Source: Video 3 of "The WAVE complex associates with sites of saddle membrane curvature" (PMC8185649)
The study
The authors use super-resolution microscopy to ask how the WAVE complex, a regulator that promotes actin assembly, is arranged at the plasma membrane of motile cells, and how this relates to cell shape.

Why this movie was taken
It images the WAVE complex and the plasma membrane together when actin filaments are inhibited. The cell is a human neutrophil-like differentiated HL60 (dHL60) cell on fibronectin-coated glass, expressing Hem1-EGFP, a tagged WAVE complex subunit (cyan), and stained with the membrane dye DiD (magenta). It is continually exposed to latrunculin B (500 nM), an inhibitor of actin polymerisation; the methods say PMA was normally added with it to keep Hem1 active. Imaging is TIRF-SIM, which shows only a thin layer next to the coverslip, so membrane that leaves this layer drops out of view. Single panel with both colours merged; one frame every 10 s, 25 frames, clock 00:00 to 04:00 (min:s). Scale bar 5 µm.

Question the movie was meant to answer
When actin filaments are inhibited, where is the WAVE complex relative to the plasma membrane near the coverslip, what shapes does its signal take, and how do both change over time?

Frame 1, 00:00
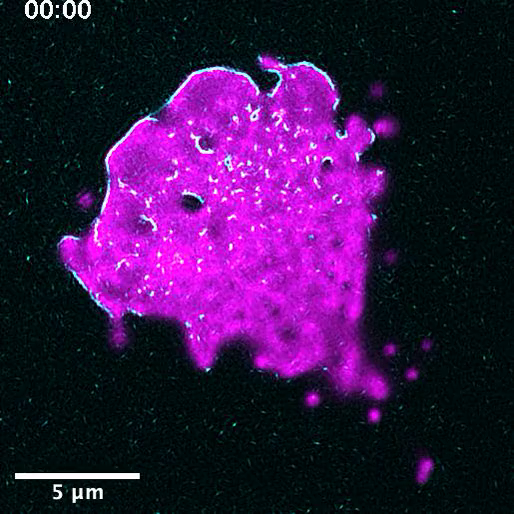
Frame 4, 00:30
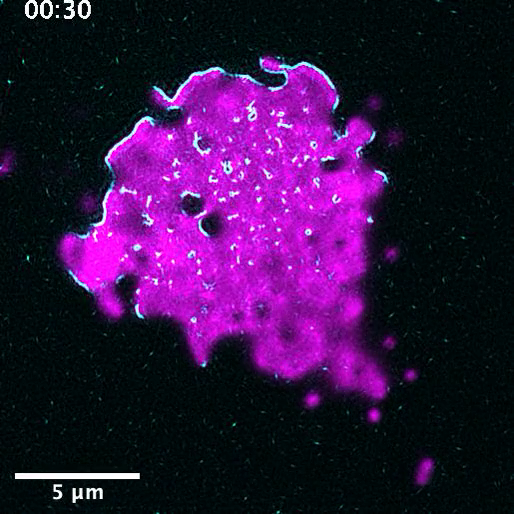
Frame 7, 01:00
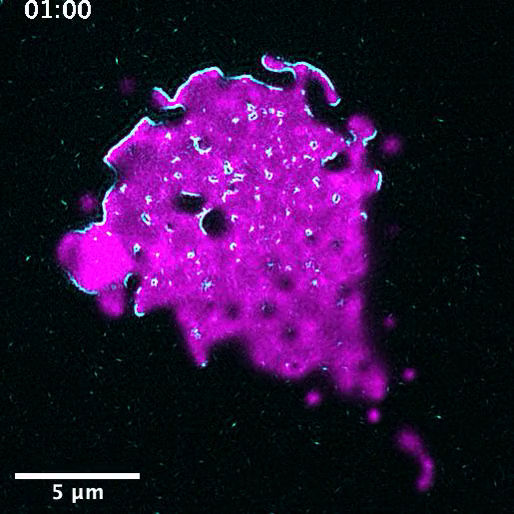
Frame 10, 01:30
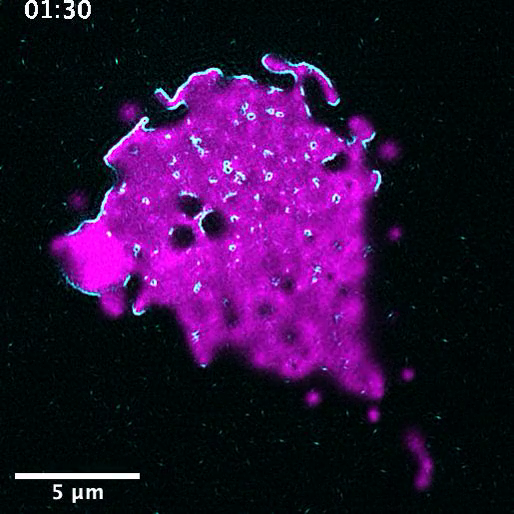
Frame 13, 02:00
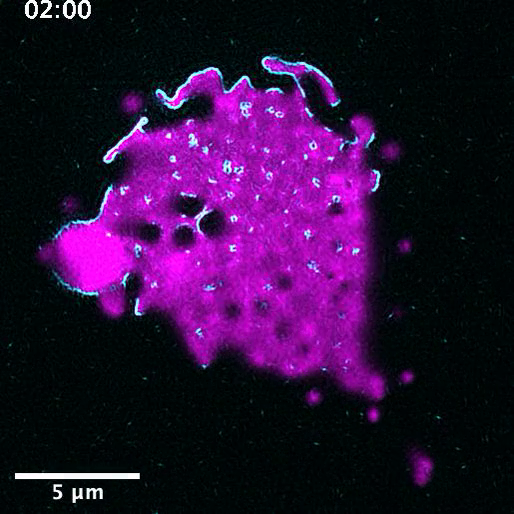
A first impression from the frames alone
A Hem1-lined pit seems to close and later reopen at nearly the same place, with Hem1 remaining there in between. Frames: at 00:00 a curved Hem1 hook borders a small DiD-poor pit. By 01:10-01:20 the pit has closed and the hook has become a compact branched assembly. Hem1 fragments stay at about this place from 01:30 to 02:30. At 02:40 a wider gap opens there, roughly half a micrometre from the first pit, with a Hem1 arc on its rim. The notes treat the 02:40 gap as new. Established: blocking actin slows WAVE removal from membrane. Inference: the site may keep a memory, either as a collapsed neck still holding WAVE or as a weak spot in the cortex. WAVE could mark the site without causing the reopening, and dense assemblies allow chance overlap.

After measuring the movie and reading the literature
Hole opens beside an old pit, not inside
In one actin-inhibited neutrophil-like cell, a WAVE-complex strip lining a small membrane pit stays in place while the pit fills in, and 70-90 seconds later a larger hole opens along the strip's other side; the two holes barely overlap, and nothing shows that the strip makes the hole open.

The proposal was that a WAVE-lined pit in a latrunculin-treated neutrophil-like cell closes, keeps its WAVE, and later reopens at a remembered place. It rests on one event in one cell; no other listed movie combines WAVE, membrane and latrunculin, so the decisive test, reopening rates across cells, cannot be run here.

The first half holds. At the start a curved Hem1 strip borders a shallow pit. The pit fills gradually, from about half the surrounding membrane signal to 0.8 by 01:30 and 0.95 by 02:30. The strip does not leave: its masks overlap in all 24 frame-to-frame intervals. It crumples, splits, and its larger piece becomes an arc on the rim of a black gap that appears suddenly at 02:40 and persists.

The second half fails on geometry. The pit lay to the right of the strip and the gap lies to its lower left, centres 0.7-0.9 µm apart, sharing at most one pixel at thresholds that define a clear hole. This is a second hole beside a retained strip.

Nor does retained WAVE visibly predict gaps in this cell. Large assemblies gained a nearby gap about as often as random footprints, for example 2 of 6 against 30%. Three of nine gaps opened with no Hem1 nearby and gained it 10-30 s later, the order expected if WAVE recognises an existing rim. At a neighbouring hook, Hem1 vanished before a bare gap opened close by.

Some measurements go the other way. The future gap site had dipped transiently to 0.80 in frames 3 and 7, lower than 95% of random discs. At the loosest threshold, membrane that had once dimmed re-darkened nearly twice as often as membrane that had not (0.54 against 0.29% per frame), although two stricter thresholds showed no difference and the strictest is insensitive. Two of six other interior gaps opened near earlier shallow pits. The target had the highest prior rim Hem1 of eight births (p = 0.11), and the rim test barely detects even visible arcs. A weak patch of membrane, independent of WAVE, therefore remains possible, at about 20%.

In Video 4, two of two followed endothelial holes close onto a WAVE spot that then disappears; neither reopens. The paper reports WAVE at necks and its concentration during hole closure, and that actin assembly opposes WAVE's membrane association, so a long-lived strip is expected. Passages read do not discuss reopening.

Verdict: a real, persistent WAVE strip borders two successive holes, most likely because gaps are common there. WAVE-based memory is not supported; cause is untested.

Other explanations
(a) Collapsed neck still holding WAVE reopens (as proposed): about 5%. For: Hem1 persists throughout. Against: opposite flanks, 0-1 px overlap, sudden large gap rather than the old pit widening.
(b) Weak patch of membrane, cortex or adhesion, not needing WAVE: about 20%. For: gap-site dips (lowest 5% of random discs) and a re-darkening excess at the loosest threshold; 2 of 6 interior births lie 0.33 and 0.40 µm from an earlier shallow pit (p = 0.02, 0.044), pooled p = 0.02 cell-wide but 0.097 within 60 px. Against: the target itself shows no such proximity to the closed pit (p = 0.32 cell-wide, 0.48 locally); one of the two close births may be one pit still deepening; sites were listed after looking; gaps cluster behind the left front anyway.
(c) The strip acts as an edge or barrier where membrane lifts on either flank: about 8%. For: the arc lies on the new rim and barely moves. Against: assemblies gain gaps at the random rate.
(d) Disturbance from the front triggers the gap: about 5% as the whole cause. In frame 15 an indentation reached about (218,133), then retracted by frame 16 leaving a DiD-bright patch beside the site. One coincidence, untested.
(e) Drift, splice or focus artefact: under 2%.

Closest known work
PMC8185649 (opened): nearest. Same: WAVE at membrane necks and hole rims, and collecting as a hole closes; it states that actin polymerisation inhibits WAVE's membrane association (citing Weiner 2007), so persistence under latrunculin is expected. Different: no later gap beside a retained assembly. What is left as new is one example of a WAVE strip bordering two successive, separate holes.
PMC5490010 (opened, keyword passages): endothelial tunnel dewetting, with tunnels reopening after laser ablation; different: induced, ezrin and myosin based.
PMC10959525 (abstract opening only): caveolin loss increases tunnel nucleation; no WAVE, no memory.
PMC5532237 (abstract opening only): cell geometry predicts bleb sites; different structure.
PMC10036328 (abstract opening only): Scar/WAVE at cell wounds; no reopening.
Seven searches returned no report of WAVE marking a reopening pit; they cover only open titles and abstracts.

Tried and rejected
Drift or splice: none. Hem1 enrichment at future gap sites: none with two rim definitions, but the mature-gap control is weak (p 0.04-0.30) and an earlier +3-frame version failed to detect rim Hem1 (p 0.48). Fate of large assemblies: about the random rate; small numbers, repeated assemblies. Pixel re-darkening: equal at thresholds 0.5 and 0.6, nearly double at 0.7; pixels are correlated and come from few sites, and a synthetic reopening shows the 0.5 version is insensitive. Proximity of births to closed pits: pooled p 0.02 to 0.097, driven by two non-target events. Gap-site dips before opening: lowest 5% of random discs, which goes against the coincidence reading. No correction for multiple tests.

